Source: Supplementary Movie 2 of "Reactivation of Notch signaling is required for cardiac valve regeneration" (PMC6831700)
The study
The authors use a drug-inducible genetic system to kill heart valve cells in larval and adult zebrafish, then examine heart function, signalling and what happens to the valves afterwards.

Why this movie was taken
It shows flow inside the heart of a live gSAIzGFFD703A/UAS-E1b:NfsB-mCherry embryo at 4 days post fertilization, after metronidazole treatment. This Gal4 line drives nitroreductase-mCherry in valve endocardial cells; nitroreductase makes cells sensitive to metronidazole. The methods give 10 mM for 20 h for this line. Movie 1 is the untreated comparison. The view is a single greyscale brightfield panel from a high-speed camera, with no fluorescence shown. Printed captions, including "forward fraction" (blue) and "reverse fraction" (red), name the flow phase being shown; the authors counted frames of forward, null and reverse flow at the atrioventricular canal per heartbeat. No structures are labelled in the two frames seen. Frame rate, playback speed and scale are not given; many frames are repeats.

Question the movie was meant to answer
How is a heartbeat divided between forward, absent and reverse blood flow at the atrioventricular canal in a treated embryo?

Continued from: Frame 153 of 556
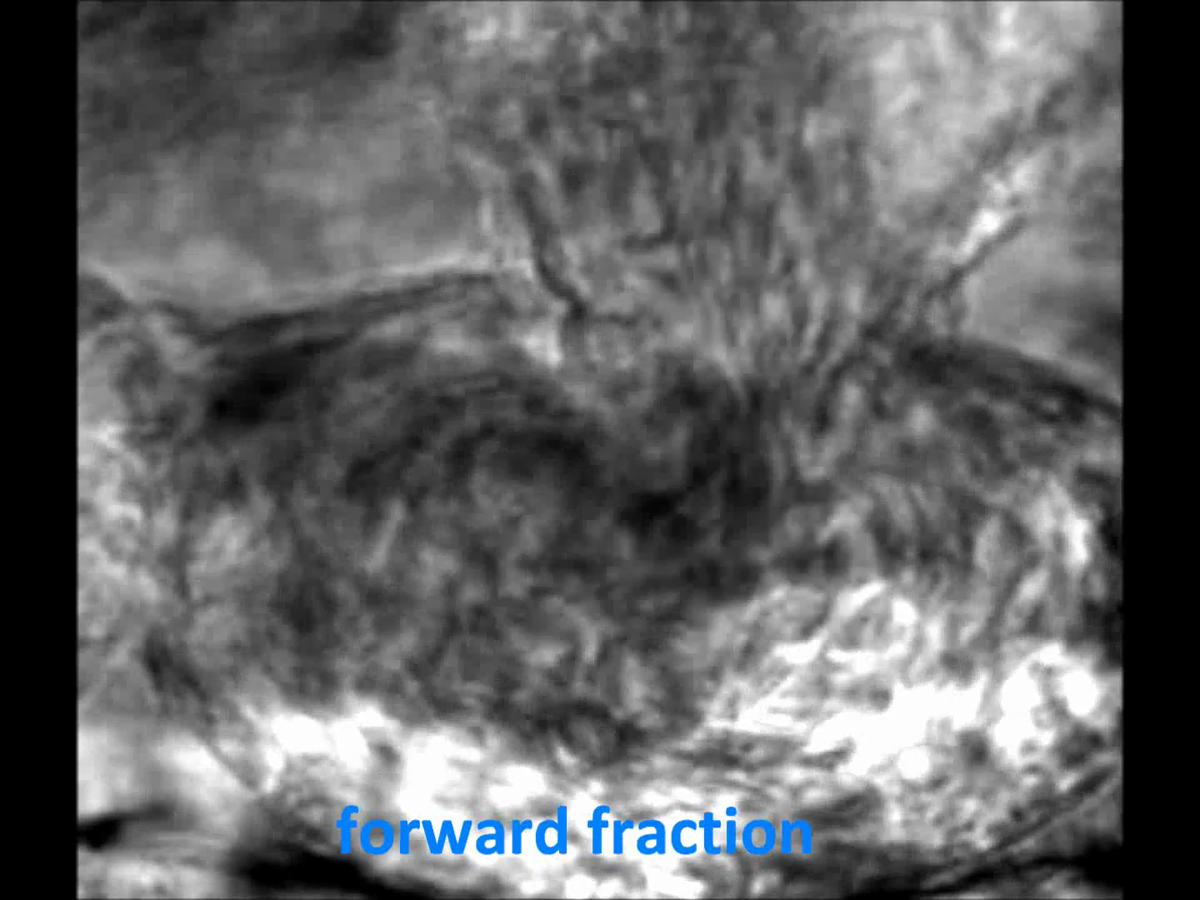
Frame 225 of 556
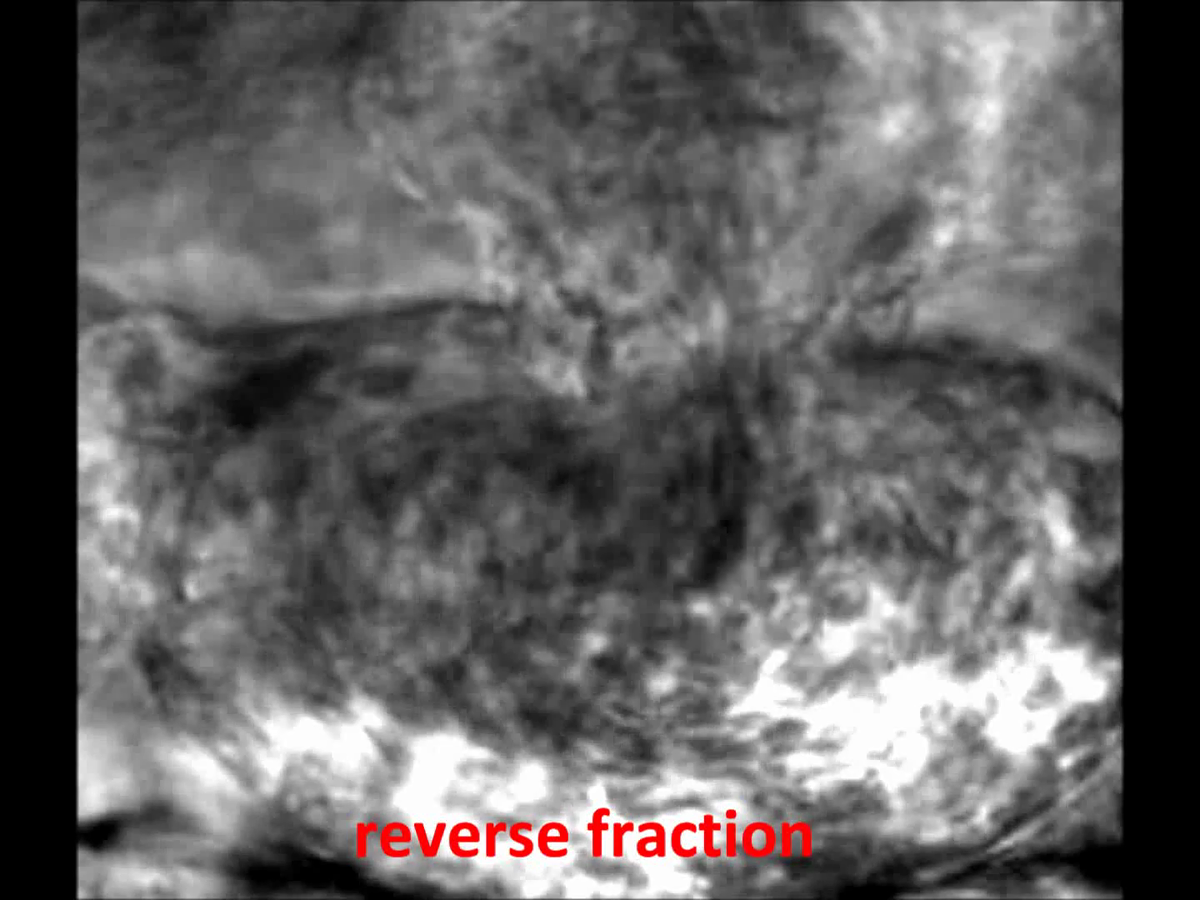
Flow through the atrioventricular canal reverses: blood slows, stops and then runs from the ventricle back into the atrium. Streaks of probable blood cells lose speed as the atrium finishes shortening, stand almost still near frame 178, and move toward the atrium from about frame 182, slightly before the score becomes reverse at 189. Backflow soon reaches a speed close to that of the earlier inflow, with ventricular blood from both sides of the inlet converging on the canal.

The ventricle is probably beginning to contract. Its shoulders stop rising near the moment of reversal and then drop. At its end away from the rounded lobe, where blood should leave, there is still little movement, so the easiest way out is back through the canal. The rounded end wall has moved out of view. Late in the interval the atrial side wall loses its sharp edge and moves outward, as a relaxing, refilling atrium would.

No leaflets are seen meeting, so the canal is not sealing yet. The authors' untreated embryo also reverses at this moment, so the reversal alone is not evidence of valve-cell loss. The pale hooked strip fades, weakening it as a leaflet candidate, though it may have left focus.

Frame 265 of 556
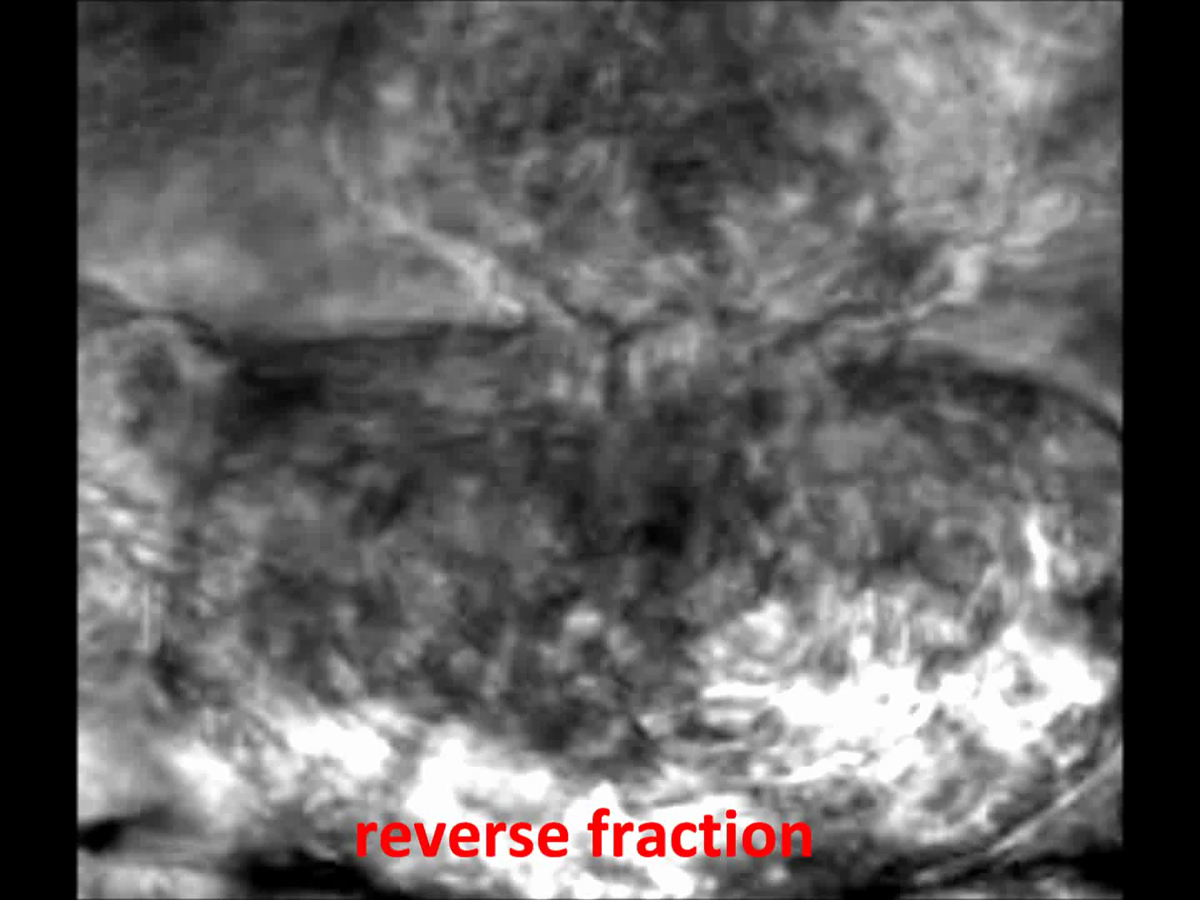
The ventricle leaks blood into the atrium for as long as this interval lasts, but the leak weakens several-fold while ejection begins. Streaks of probable blood cells above the canal still move away from it, ever more slowly, and break up into short, curved texture. From about frame 245, blood in the part of the ventricle away from the rounded end changes course and streams away from the canal, while the texture at that far end starts to flicker rapidly. That end is therefore probably the outflow, now opening, and for a while the ventricle empties both ways.

The atrium loses its squeezed cone shape: its borders bow outward into a broad floor around the canal. Backflow and venous return could both be filling it. The ventricular shoulders drop steadily, fitting a contraction already under way, although the rounded end wall lies outside the view.

A small forked dark seam at one canal edge persists throughout, making it better candidate canal or valve tissue than passing blood. The tissue edges draw somewhat closer, but no seal is visible.

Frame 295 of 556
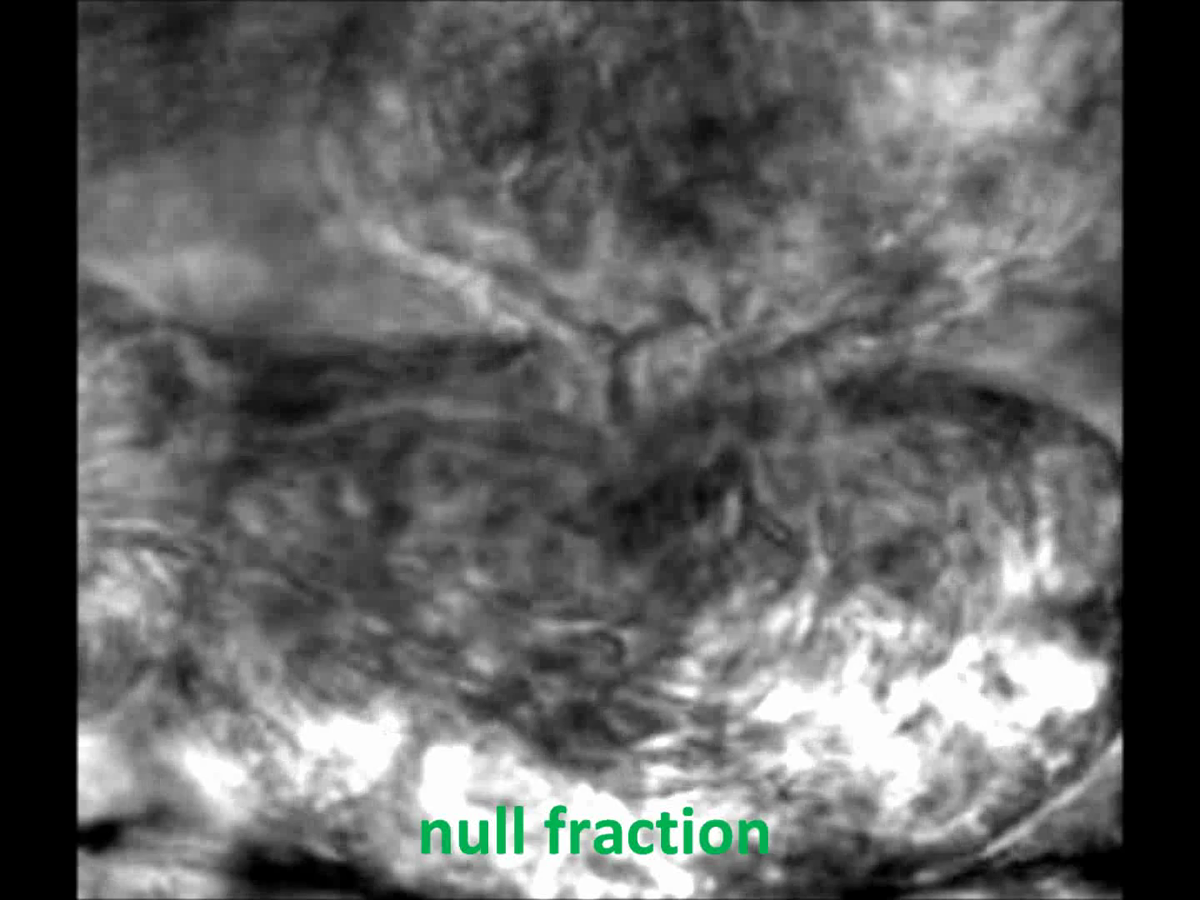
Flow through the atrioventricular canal stops while the ventricle ejects blood the other way. Movement of blood back into the atrium fades to almost nothing shortly before the score changes from reverse to null at frame 285. Over the same frames, ventricular blood streams faster toward the end opposite the rounded lobe, lengthwise in the main chamber and slanting along the wall facing the canal, where the outflow tract probably begins.

The canal's closing coincides with tissue coming together. The forked seam persists beside a rounded pale body, and the opposite tissue edge now converges on it. Ventricular pressure may be pressing the remaining canal tissue together, but balanced pressures could also halt flow, and brightfield cannot confirm a seal. I was therefore too quick to expect no closure: the canal seems to stop leaking late, after ejection has started.

A pale line appears beneath one ventricular shoulder, possibly the inner surface of shortening muscle or the edge of a stream.

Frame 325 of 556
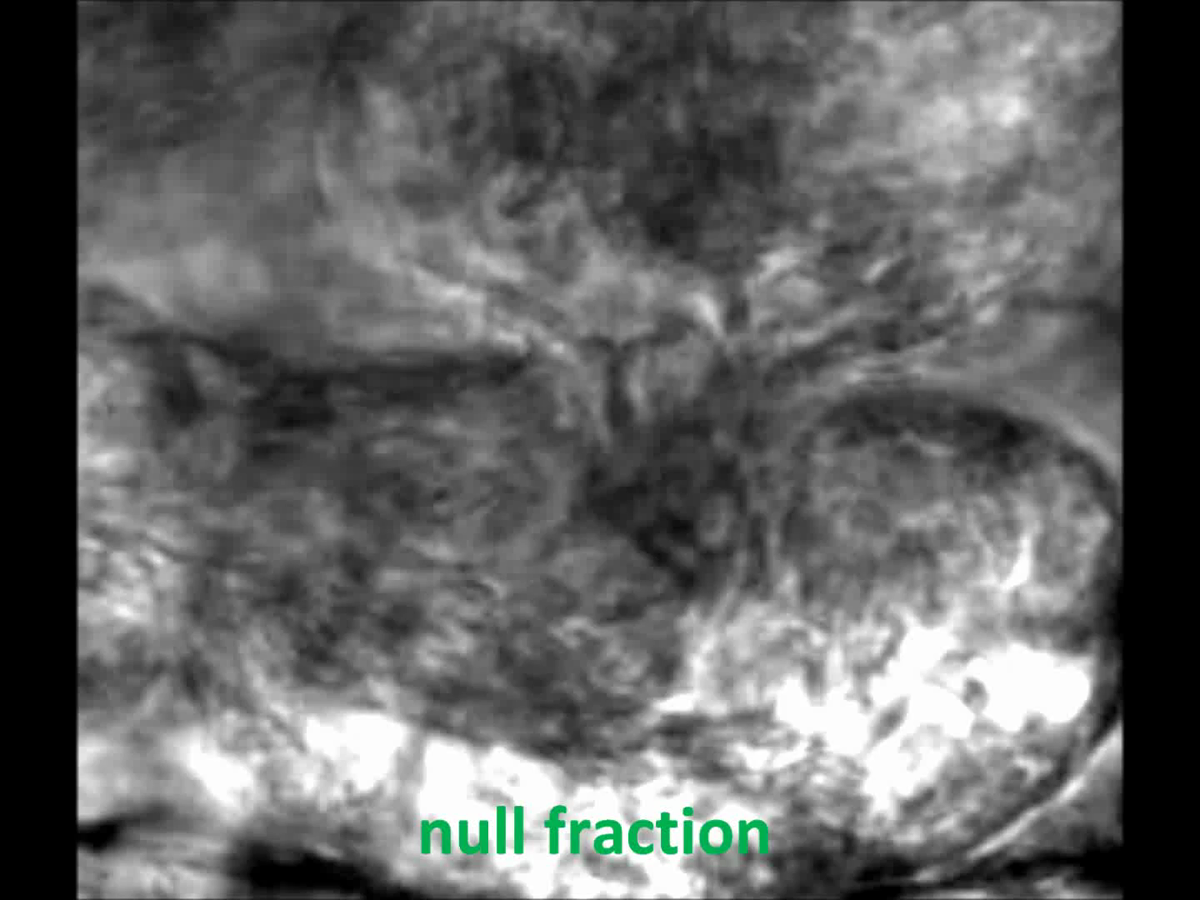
The ventricle keeps ejecting while flow through the atrioventricular canal stays halted. Blood in the main chamber moves steadily toward the end opposite the rounded lobe and gathers into a narrowing stream there, at the edge of the view, where the outflow tract probably begins. Fine parallel streaks of probable blood cells mark this stream. The shoulder beside the canal drops and curls into a tighter arc, and the rounded end wall comes back into view moving inward, so the chamber is losing volume.

The pale line I noted under the shoulder breaks up and is lost, so it was probably moving blood.

At the canal, the forked seam and rounded body hold together, with the opposite edge still against them and no stream crossing. Canal and nearby blood shift slowly toward the ventricle as one, as the shrinking chamber pulls its base down. That fits remaining canal or valve tissue resisting ventricular pressure, though a seal is still unproven. Short streaks continue along one atrial wall, probably from venous filling.

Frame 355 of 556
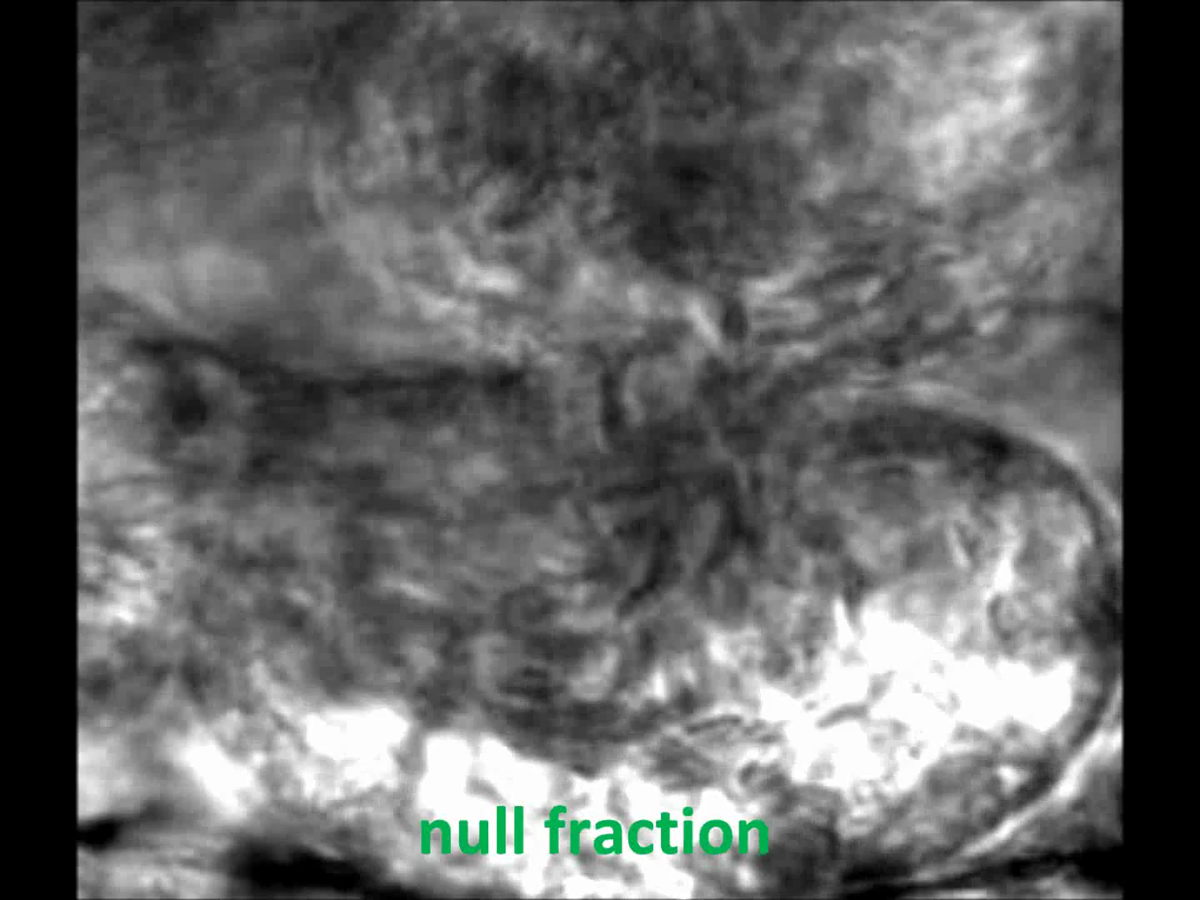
The ventricle keeps contracting and ejecting at a steady rate, while the canal carries no detectable through-flow. The shoulder and rounded end wall move farther inward, and the dark band lining that shoulder becomes broader, as shortening muscle should thicken, although a change in focus could look the same. The wall facing the canal barely moves, so the chamber shrinks mainly from its rounded end and its base.

Blood in the main chamber continues toward the outflow end. Beneath the canal, the compact dark wedge loses its shape and is replaced by curved streaks, but blood there hardly moves relative to the surrounding tissue, so this pocket lies beside the main stream.

The canal's rounded body and seam stay in place, but the seam's fork fades to a single line, so that fork was a less constant landmark than I suggested. The canal and its seam travel together toward the ventricle with no stream crossing, which supports the null score without proving a seal. Longer streaks along the atrial wall probably reflect continued filling from the veins.

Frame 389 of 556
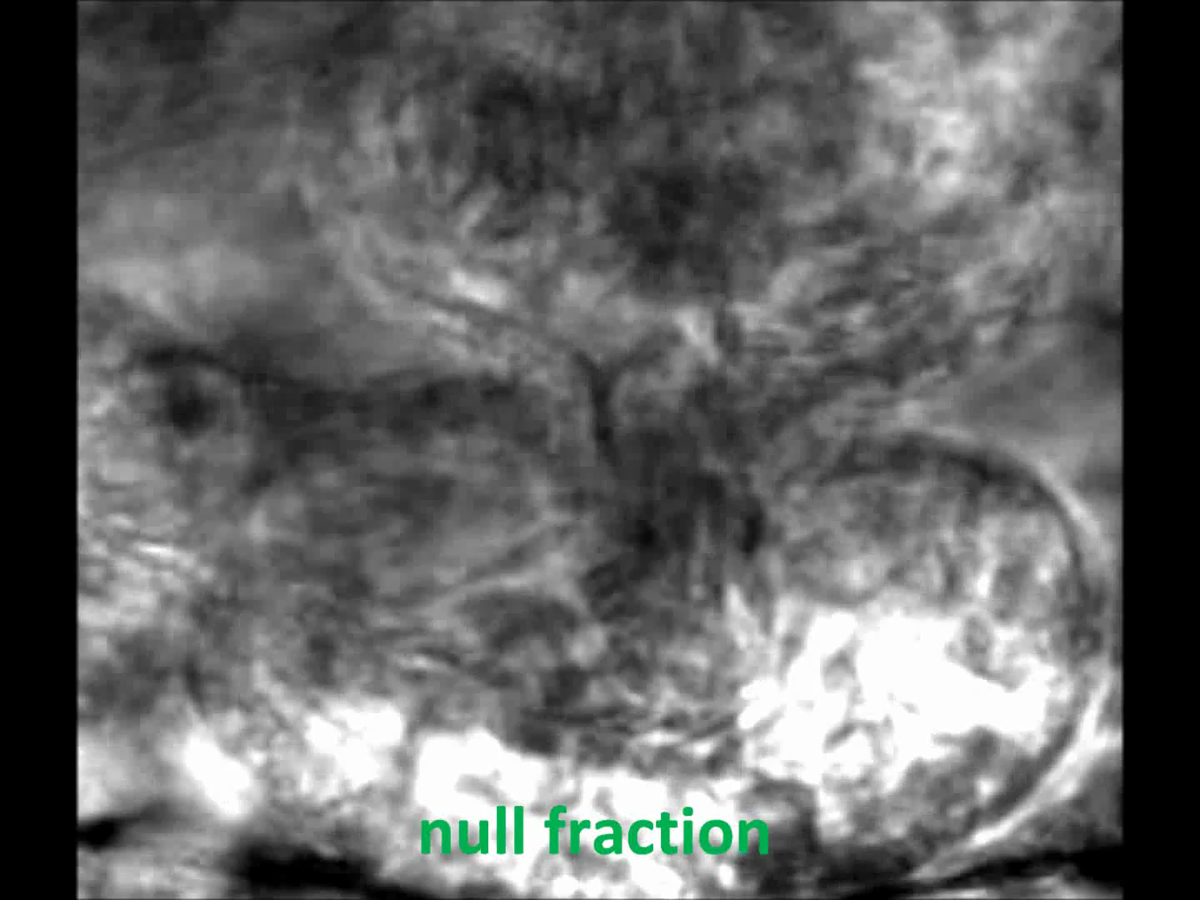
The ventricle keeps shrinking at a steady pace while the canal still shows no stream crossing. The shoulder and rounded end wall move clearly inward, and a paler gap widens outside that wall. Because the wall now lies well within view, this is the clearest sight yet of the chamber losing volume, rather than a sign that contraction has strengthened. Blood in the main chamber continues toward the outflow end.

Beneath the canal, a compact dark mass re-forms with fine streaks radiating from it. It may be blood cells crowded against a closed inlet, or canal tissue drawn inward by muscle. A dark strand between it and the shoulder appears and then fades, so it is a weak valve candidate.

The canal seam's fork returns, one arm continuous with the atrial floor, so its earlier fading was probably a focus change. That favours canal tissue where atrium meets ventricle, still without proving a seal.

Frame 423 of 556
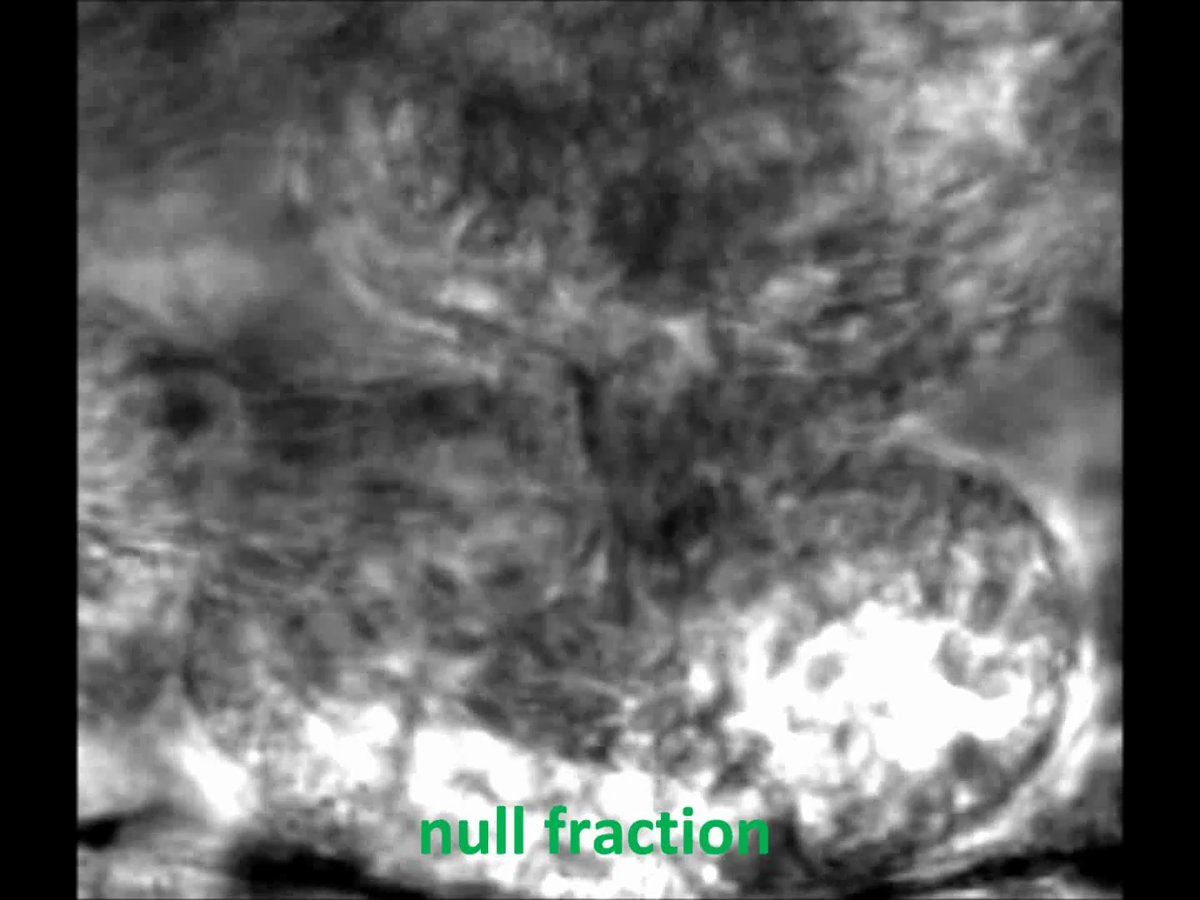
The ventricle keeps shortening, and its ejection starts to weaken only near the end of this interval, while the canal still carries no visible through-flow. The rounded end wall and the shoulder beside the canal move farther inward, and the paler gap outside them widens again. The dark band lining that shoulder thins and fades instead of broadening, which weakens my earlier reading of it as thickening muscle.

Blood in the middle of the ventricle still moves toward the outflow end for most of the interval, then begins to slow, first near that end. The change from long streaks to separate, rounded grains fits this slowing.

At the canal, the broad dark mass shrinks to a compact spot, favouring shifting blood cells over fixed tissue. The seam now continues as a tapering strand into the ventricle, kept through several frames. It could be canal lining or surviving leaflet under tension, but similar strands have vanished before, and closure remains unproven.

